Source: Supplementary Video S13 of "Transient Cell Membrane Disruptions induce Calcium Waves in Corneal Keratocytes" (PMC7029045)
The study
The authors use a multiphoton laser to make a small, transient tear in the plasma membrane of a single keratocyte (the fibroblast-type cell of the corneal stroma). They image calcium in cultured human and mouse stromal cells and in pieces of human cornea, under various drugs and media.

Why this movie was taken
It is the untreated control (DMEM medium) for a thapsigargin experiment in ex vivo human corneal rim tissue, pinned endothelial side up. Cells are loaded with the calcium dye Cal-520-AM (green, brighter when calcium rises). Single panel, one thin confocal plane (about 1.8 µm section), 20x objective. Methods state 50 scans at 1 per second (about 50 s), with the 820 nm laser fired at a 9 µm circle on the target cell repeatedly, after every 3 scans. The red arrow points to the targeted cell; the white circle is a fixed mark added by the authors for their analysis. No printed clock or scale bar.

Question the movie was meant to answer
Does calcium signal change in the targeted keratocyte or in other cells of the tissue after laser wounding, and if so, when and where?

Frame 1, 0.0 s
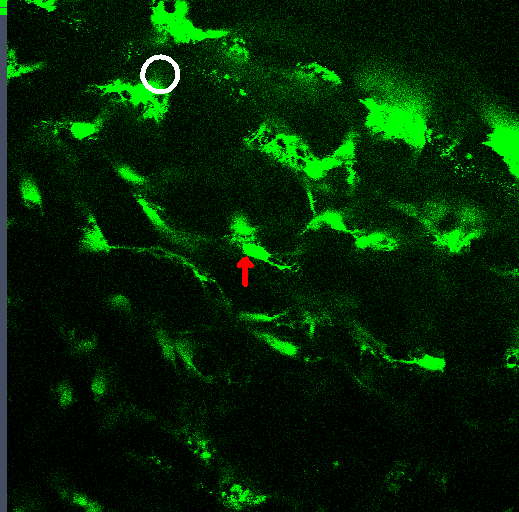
These are keratocytes, the sparse fibroblast-type cells that maintain the collagen of the corneal stroma, still in their native matrix. Their bodies send long, thin processes between the lamellae, and some reach toward neighbours: one cell trails a branching process past several others, and a fine strand links a large perforated, sheet-like cell to the cell below it. In cornea generally, such processes meet at gap junctions, but this frame cannot show whether these cells are coupled.

A resting keratocyte holds cytosolic calcium near 100 nM, against millimolar levels outside and large stores in the ER, by pumping it out across the plasma membrane and into the ER. A membrane tear should let calcium rush in, a signal that in other cells triggers resealing; released ATP or gap junctions could carry the response to neighbours. With no thapsigargin here, the ER stores should be available to contribute.

By the stated protocol, this first scan precedes wounding. The targeted cell is intact, a compact body with a tapering process, beside a more diffuse neighbour. Cal-520 is already bright in many cells, but uneven dye loading and focal depth affect this, so it does not prove high calcium. Several bodies, including the target's, look saturated, which could hide a further rise there.

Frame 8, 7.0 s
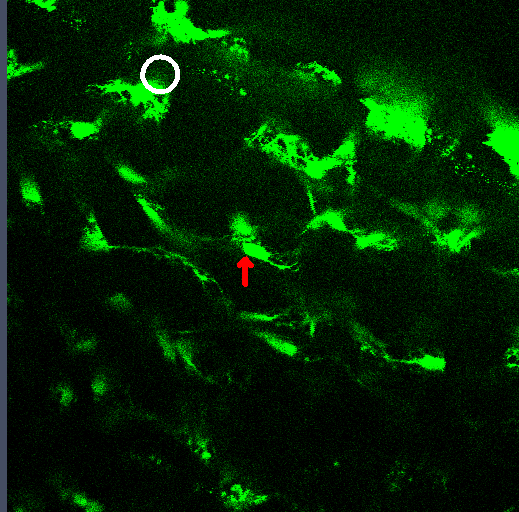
The keratocytes hold their calcium steady over these seven seconds, with no rise in the targeted cell and no wave spreading to its neighbours. The laser has probably been firing: a small mark at the corner of the image appears every third scan, matching the stated schedule, and would put firings near 0, 3 and 6 s. None of them is followed by a change here. The target keeps its shape and its bright Cal-520 signal, so it has not visibly lost dye as a cell with a large unsealed hole would. Its body is too saturated to show a further rise, but its dimmer process, the gap beside it and the diffuse neighbour could show one, and all stay flat.

The elongated cell and its faint strand toward the target also keep a constant signal. The tissue only settles sideways very slightly, which does not touch the calcium reading. Either these pulses have not opened the membrane, or any influx is too small, brief or masked by saturation to register.

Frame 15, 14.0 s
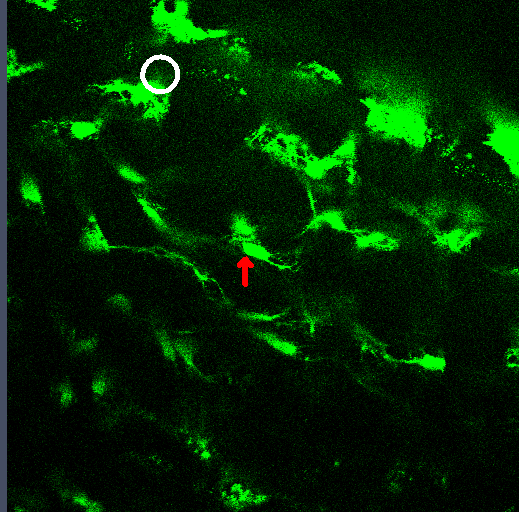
The keratocytes still show no calcium response, either in the targeted cell or in its neighbours. If the corner mark on every third scan reports the laser, five firings have now passed, the latest near 12 s. In other cell types calcium enters within about a second of a tear, and waves in cultured astrocytes, for example, travel at about 9–23 µm/s (PMC5640625), so nearby cells have had time to respond if a strong signal had been released. The target's unsaturated process and the diffuse neighbour beside it stay at their starting Cal-520 level, and the target has not visibly lost dye.

The elongated cell, its faint strand and the area to be marked by the circle are also unchanged apart from scan-to-scan noise. Probably the membrane has not been effectively torn yet, or each small tear has resealed before much calcium entered, although a local rise hidden by saturation in the target's body remains possible.

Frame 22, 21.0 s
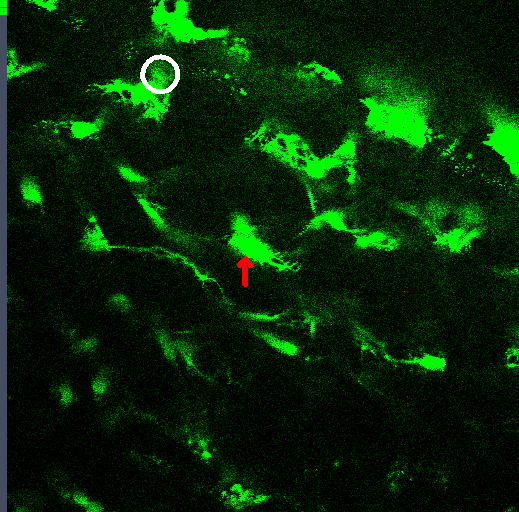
The targeted keratocyte now raises its calcium, the first response in this movie, which probably means that a laser pulse has finally torn its membrane. At 16 s, in the scan after the sixth firing mark, the Cal-520 signal at its edge steps up; after the next mark it jumps again at 19 s, fills the gap toward the diffuse neighbour and starts to thicken the process. Stepping in time with the laser suggests that each pulse renews influx, with ER release possibly adding to it, though unrecorded pauses during firing could also make steps. Other rim pieces in this study also take their first sharp step at this scan, so the delay probably comes from the laser regime or accumulated damage rather than chance. Surrounding cells stay put and equally sharp, so a focus shift is unlikely. The neighbour's own signal stays at baseline, so it behaves as a separate compartment, even though the two now look joined.

A second rise appears in the circled area beside the distant ragged cell. It begins faintly in the same scan as the target, roughly doubles its starting signal by 19 s and is sustained. Cells nearer the wound stay steady, so this is not a wave crossing the tissue between them. A fast connection outside this plane or a coincidental spontaneous rise fits better than ATP diffusing so far so quickly.

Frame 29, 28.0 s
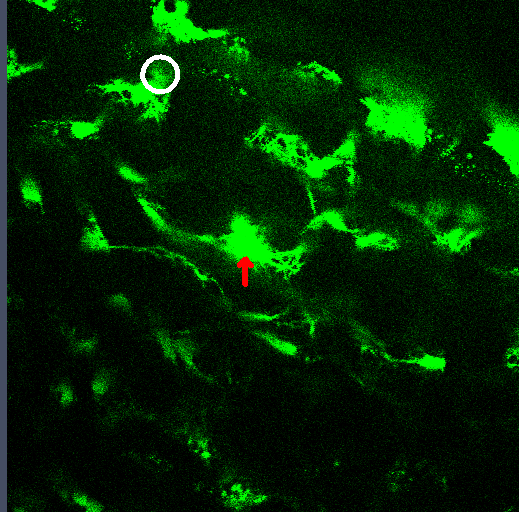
The targeted keratocyte's calcium rise now spreads into its processes and begins to reach its neighbours, in steps that keep the laser's three-second rhythm. At 22 s Cal-520 abruptly lights a fine branching meshwork at the end of its tapering process. At 25 s a strand on the opposite side lights in one scan, strongest next to the target, and by 28 s it joins the target to the elongated cell. These branches probably existed already and become visible as calcium rises, since seconds is too fast for such growth.

At 28 s the diffuse neighbour, flat until now, brightens clearly for the first time, about 12 s after the target, and merges with it into one broad bright mass. That delay fits a second cell receiving the signal, or a part of the same cell that calcium reaches late. Each step follows a firing mark, so repeated pulses probably keep renewing influx, with possible ER release, faster than pumps and resealing can counter it. The haze around the cell could be out-of-focus light or some leaked dye.

The end of the elongated cell nearest the target rises only slightly, and the rest of that cell does not. The circled response holds its level, while most other cells stay steady, so there is still no general wave.

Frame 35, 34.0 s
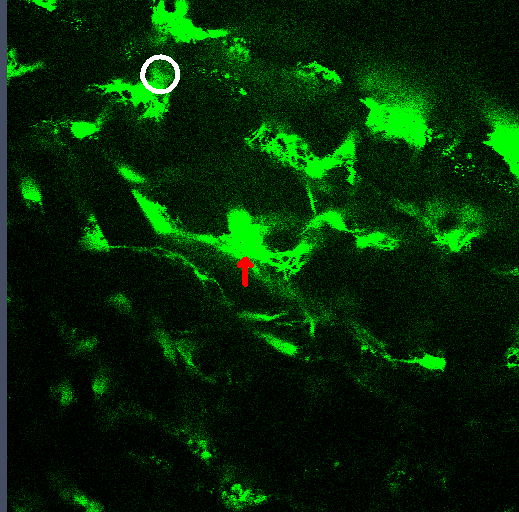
The calcium rise now reaches the elongated cell beside the target and travels along it. At 31 s its Cal-520 signal jumps in the end nearest the target, and at 34 s the far end follows, so the rise moves away from the wound through the cell. The near end fills about 6 s after the strand lit up, which fits calcium or IP3 passing through gap junctions, or locally released ATP. If the two bodies are parts of one cell, it is simply internal spread.

The diffuse neighbour takes its largest step at 31 s and now nearly matches the target. Both jumps follow laser marks, and unaffected cells stay equally sharp and in place, so this is signalling rather than a focus shift. The meshwork extends to the process of the arched cell, a second faint band bridges from the diffuse neighbour toward it, and faint extensions brighten toward the forked cell, but the arched and forked bodies show no clear rise.

The base of the target, where the laser is aimed, has just begun to dim while these other parts gain. The circled response persists without strengthening. Most distant cells stay steady, so the spread appears to follow the target's connections rather than form a general wave.

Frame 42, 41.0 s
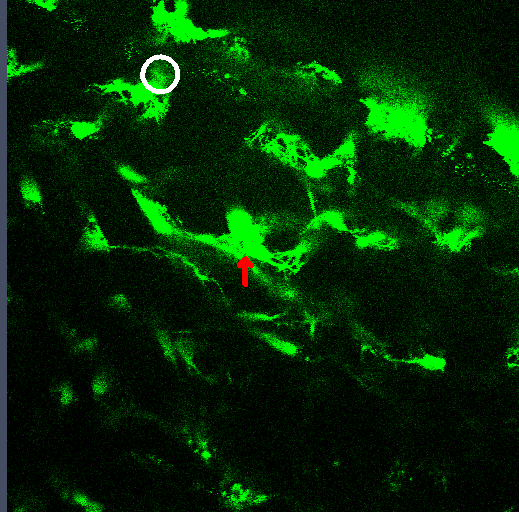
The response is redistributing: the wounded part of the targeted keratocyte is losing signal while its neighbours hold or gain. The base of the target has dropped to about two thirds of its peak Cal-520 rise, and the meshwork beside it to about five sixths. The diffuse neighbour, the connecting strand and the elongated cell stay at or near their highest levels. Unaffected cells keep their position and sharpness, so a focal shift is an unlikely cause. The loss could be pumps clearing calcium as a tear reseals, dye leaking out, or bleaching by the repeated pulses; in two other rim recordings without thapsigargin the wounded area falls to or below its starting signal, which calcium clearance alone would not readily explain.

On the side facing the forked cell, a diffuse extension that was already faint gains a bright patch at its end, in steps at 37 and 40 s that still follow the laser marks. It could be another process of the target filling with calcium, or part of an out-of-focus cell responding, since the forked cell's body shows no clear rise.

The circled response persists but has begun to weaken slightly, while the perforated cell and most distant cells remain steady, again arguing against a tissue-wide wave.

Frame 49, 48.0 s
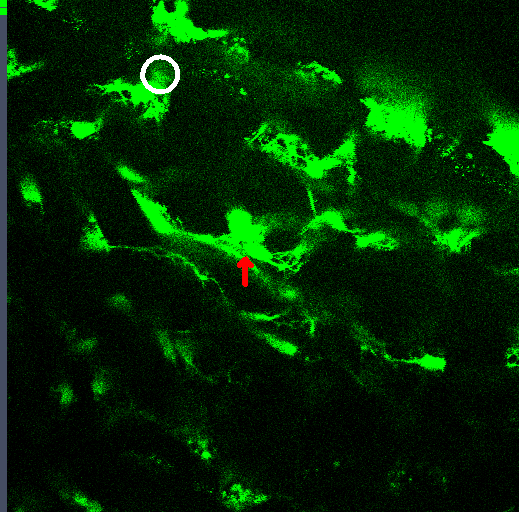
The targeted keratocyte keeps losing signal at its wounded side while its neighbours stay at a plateau, some 32 s after the rise began. Its base has fallen to just over half of its peak Cal-520 rise and its meshwork to about seven tenths, thinning into more distinct strands. The decline has been gradual over many scans, and untargeted cells keep the same position and sharpness, so a focal shift does not explain it. Calcium clearance, dye loss and laser bleaching all remain possible, and this single dye cannot separate them. Saturation would hide a modest decline in the brightest part of the body.

The diffuse neighbour, the connecting strand and the elongated cell are at their highest levels, so these parts show no recovery: entry or release there at least matches pumping. The patch toward the forked cell stops gaining after about 44 s. The circled response has drifted down by roughly a quarter from its peak rise, perhaps the start of its own recovery.

The perforated cell and most others remain steady. The response thus stays largely confined to the target, the parts next to it and the circled site, whose link to the wound remains unproven.

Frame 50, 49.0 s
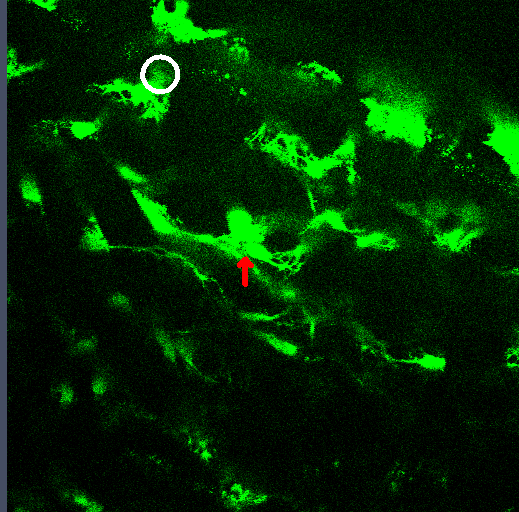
The targeted keratocyte ends the recording with its calcium signal still raised but past its peak: this last second adds only scan-to-scan flicker. Cal-520 stays strong in the diffuse neighbour, the connecting strand and the elongated cell, about 33 s after the rise began, while the target's base and meshwork keep the reduced level they reached by gradual decline. The circled site remains raised, below its peak.

Over the whole movie, the target and, more faintly, the circled site first rose at 16 s. The target's meshwork followed at 22 s, the strand at 25 s, the diffuse neighbour at 28 s and the elongated cell mainly from 31 s, while most other keratocytes held steady. These advances mostly came in the scan after a laser mark, which supports a wound-driven response renewed by repeated pulses. The order near the target fits influx through a tear followed by selective spread, but the movie cannot show whether ER release, gap junctions or ATP carried it. Without an unwounded recording, a spontaneous rise at the circled site also remains possible. The wounded side fades but never returns to its starting level, and fading could be clearance, dye loss or bleaching, so resealing is untested here.

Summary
Keratocytes keep cytosolic calcium low with membrane and ER pumps. A membrane tear should let external calcium rush in, and ER stores, intact here without thapsigargin, may add to it. In this corneal stroma, the cells held steady until 16 s, although a corner mark on every third scan suggests that the laser had fired several times. The targeted keratocyte's Cal-520 signal then rose in steps, usually in the scan after a mark, reaching a fine process meshwork at 22 s and a strand on the opposite side at 25 s. The diffuse neighbour beside it first brightened at 28 s, and the elongated cell joined by the strand at 31 s, from its near end to its far end by 34 s. A diffuse extension toward the forked cell filled in steps until about 44 s. The circled site beside a distant ragged cell began to rise at 16 s and was clear by 19 s. From about 34 s the target's wounded side lost signal gradually, its base to just over half of its peak rise, while the neighbour and elongated cell stayed high. Most other keratocytes held steady, so no tissue-wide wave appeared.

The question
Yes: calcium signal rises in the targeted keratocyte, in the parts connected to it and at a distant site, but the movie answers only partly. The target is unchanged at 14 s and clearly raised by 21 s, with onset at 16 s. The diffuse neighbour is raised at 28 s, and the elongated cell by 34 s and still at 48 s. The circled site, which the authors label the farthest affected cell, is raised at 21 s compared with 14 s. Most other cells do not clearly respond. The steps after the presumed laser marks support a wound response, although pauses during firing could contribute and no frame shows the tear. Saturation hides the size and any early rise in the target's body. The neighbour and the elongated cell may be continuous with the target, and the circled rise may be spontaneous.

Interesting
1. The distant circled site starts rising in the same scan as the target and is near its plateau 3 s later, while unsaturated cells in between stay steady. If the scale matches the cultured-cell movies, it lies roughly 170 µm away, implying over 50 µm/s; astrocyte waves move at about 9–23 µm/s (PMC5640625). Slow ATP diffusion is therefore unlikely unless firing adds unrecorded time. The rise is quite certain, its link to the wound weak. Test with unwounded recordings, true time stamps, gap-junction block and rapid z-stacks.

2. The strand brightens 6 s before the elongated cell's near end jumps, and the diffuse neighbour waits 12 s although it touches the target. This could mean slow transfer across gap junctions, or spread within one cell. I am confident of the order, not the mechanism. Test with a membrane label to find the cell boundaries, then a gap-junction blocker or dye transfer.

3. The target responds only after about six marked firings, and three other rim recordings also take their first sharp step at this same scan, whereas two cultured-cell recordings respond in the scan after a single mark. Accumulated damage, small tears that reseal, or a laser setting that changes during the run could explain it; chance misses seem less likely. The shared delay is clear, the cause a guess. Test with logged pulse energy, a single shot, lower dye gain and a membrane-impermeant dye that reports entry.

